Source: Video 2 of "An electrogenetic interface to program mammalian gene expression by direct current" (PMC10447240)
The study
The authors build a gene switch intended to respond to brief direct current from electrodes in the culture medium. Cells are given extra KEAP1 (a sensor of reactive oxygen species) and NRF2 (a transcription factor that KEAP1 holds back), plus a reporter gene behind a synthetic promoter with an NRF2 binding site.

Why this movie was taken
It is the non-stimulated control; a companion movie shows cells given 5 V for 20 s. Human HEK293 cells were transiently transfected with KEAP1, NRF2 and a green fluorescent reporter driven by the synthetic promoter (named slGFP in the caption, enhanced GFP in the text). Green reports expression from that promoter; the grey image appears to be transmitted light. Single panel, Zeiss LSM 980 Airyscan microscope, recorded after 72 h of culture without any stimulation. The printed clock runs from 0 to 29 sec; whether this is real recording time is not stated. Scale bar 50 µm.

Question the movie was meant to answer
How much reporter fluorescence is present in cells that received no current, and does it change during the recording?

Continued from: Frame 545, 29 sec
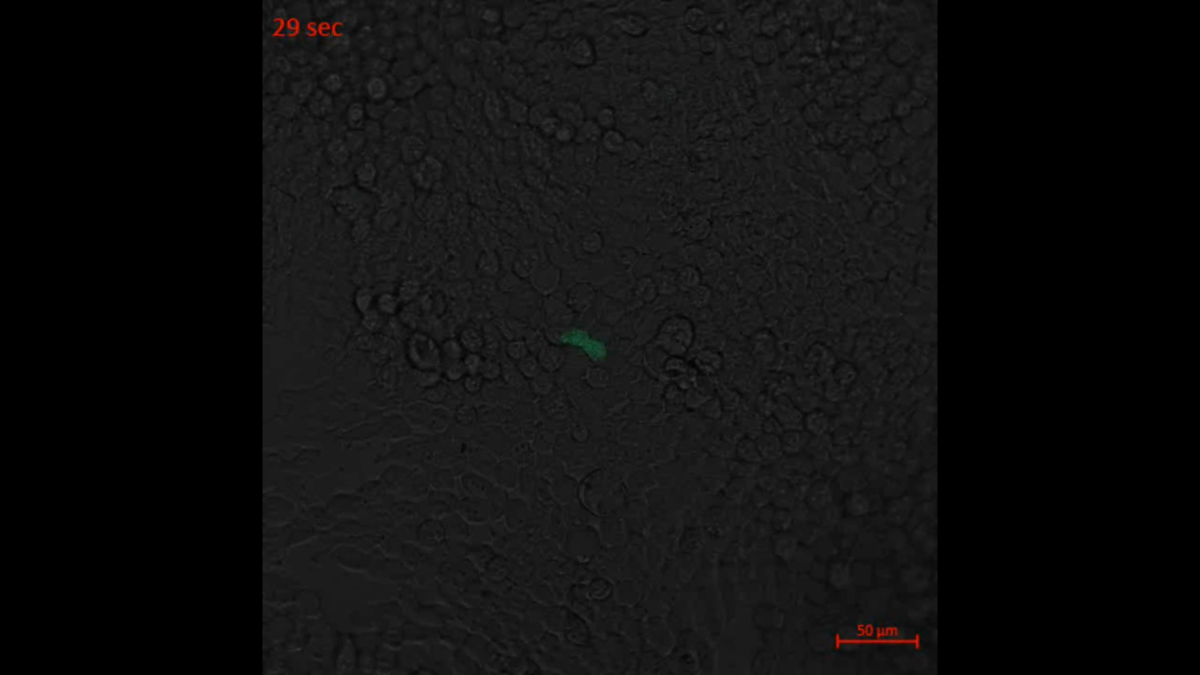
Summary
In these HEK293 cells, KEAP1 should hold back NRF2 and so keep the NRF2-responsive GFP reporter quiet. From other work, oxidised KEAP1 stops directing NRF2 to degradation, and newly made NRF2 then accumulates, enters the nucleus and drives promoters carrying its binding site (PMC5339396). Here no current supplies oxidants. From 0 to 29 sec, after 72 h of culture, one elongated cell or touching pair about 30 µm long holds clear GFP, and the rest of the crowded layer stays essentially dark. A fresh picture arrives with each printed second. Across these pictures the GFP signal varies by about 2% with no trend, and the body neither moves nor changes width, so the GFP pool is retained without visible synthesis, leakage or marked bleaching. Neighbouring flat cells and rounded clusters keep their contacts. The bright cell probably leaked during culture because its plasmid dose or NRF2 outran KEAP1. If the clock is real, the clip is too short to show new induction, since GFP must be transcribed, translated and matured.

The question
Unstimulated cells contain very little reporter: one clearly GFP-filled cell or pair, covering about 0.2% of the field, plus at most two doubtful traces. That amount does not change during the recording. In the companion movie of cells given 5 V for 20 s, the same threshold marks about 16% of the field in roughly 40 patches, ranging from dim to saturated. Those cells are already bright when the recording begins and also stay steady. The difference between the conditions therefore lies in what accumulated before each recording, not in a response during it. The movie answers the question clearly for bright reporter, but not for weak expression. It only partly tests the switch's tightness: no marker shows which cells took up the plasmids, only one field per condition is seen, the clock may not be real time, and the two movies differ in background brightness and contrast, so matched display settings cannot be assumed.

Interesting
1. Reporter leak is strikingly uneven: one body is bright among almost entirely dark neighbours. This could mean an unusual plasmid dose, since transient transfection gives a wide spread of copy numbers (PMC8257781), excess NRF2 over KEAP1, or local oxidative stress. The unevenness is certain; its cause is not. Co-transfecting a constitutive marker, staining KEAP1 and NRF2, and adding a redox sensor would separate these.

2. The GFP-filled body has two lobes 10-11 µm wide and a shallow waist of about 9 µm that keeps its place and width throughout. It may be two sister cells that inherited the same plasmids, or one bent cell. My confidence in two cells is low, because GFP is continuous across the waist with no visible boundary. Membrane and nuclear dyes would decide, and longer tracking would test shared inheritance.

3. A very faint tint recurs on the same two cells: clearly in 23 of 28 sampled seconds on a rounded cell beyond the upper cluster, and in 15 of 28 on a flat, angular cell. No other cell in the area examined shows it in more than 3. A fixed weak source in each is therefore likely. It could be weak leak, which would make restraint graded rather than all-or-none, or autofluorescence. My confidence that it is GFP is low. Uncompressed data, untransfected and reporter-only controls, and flow cytometry would test it.

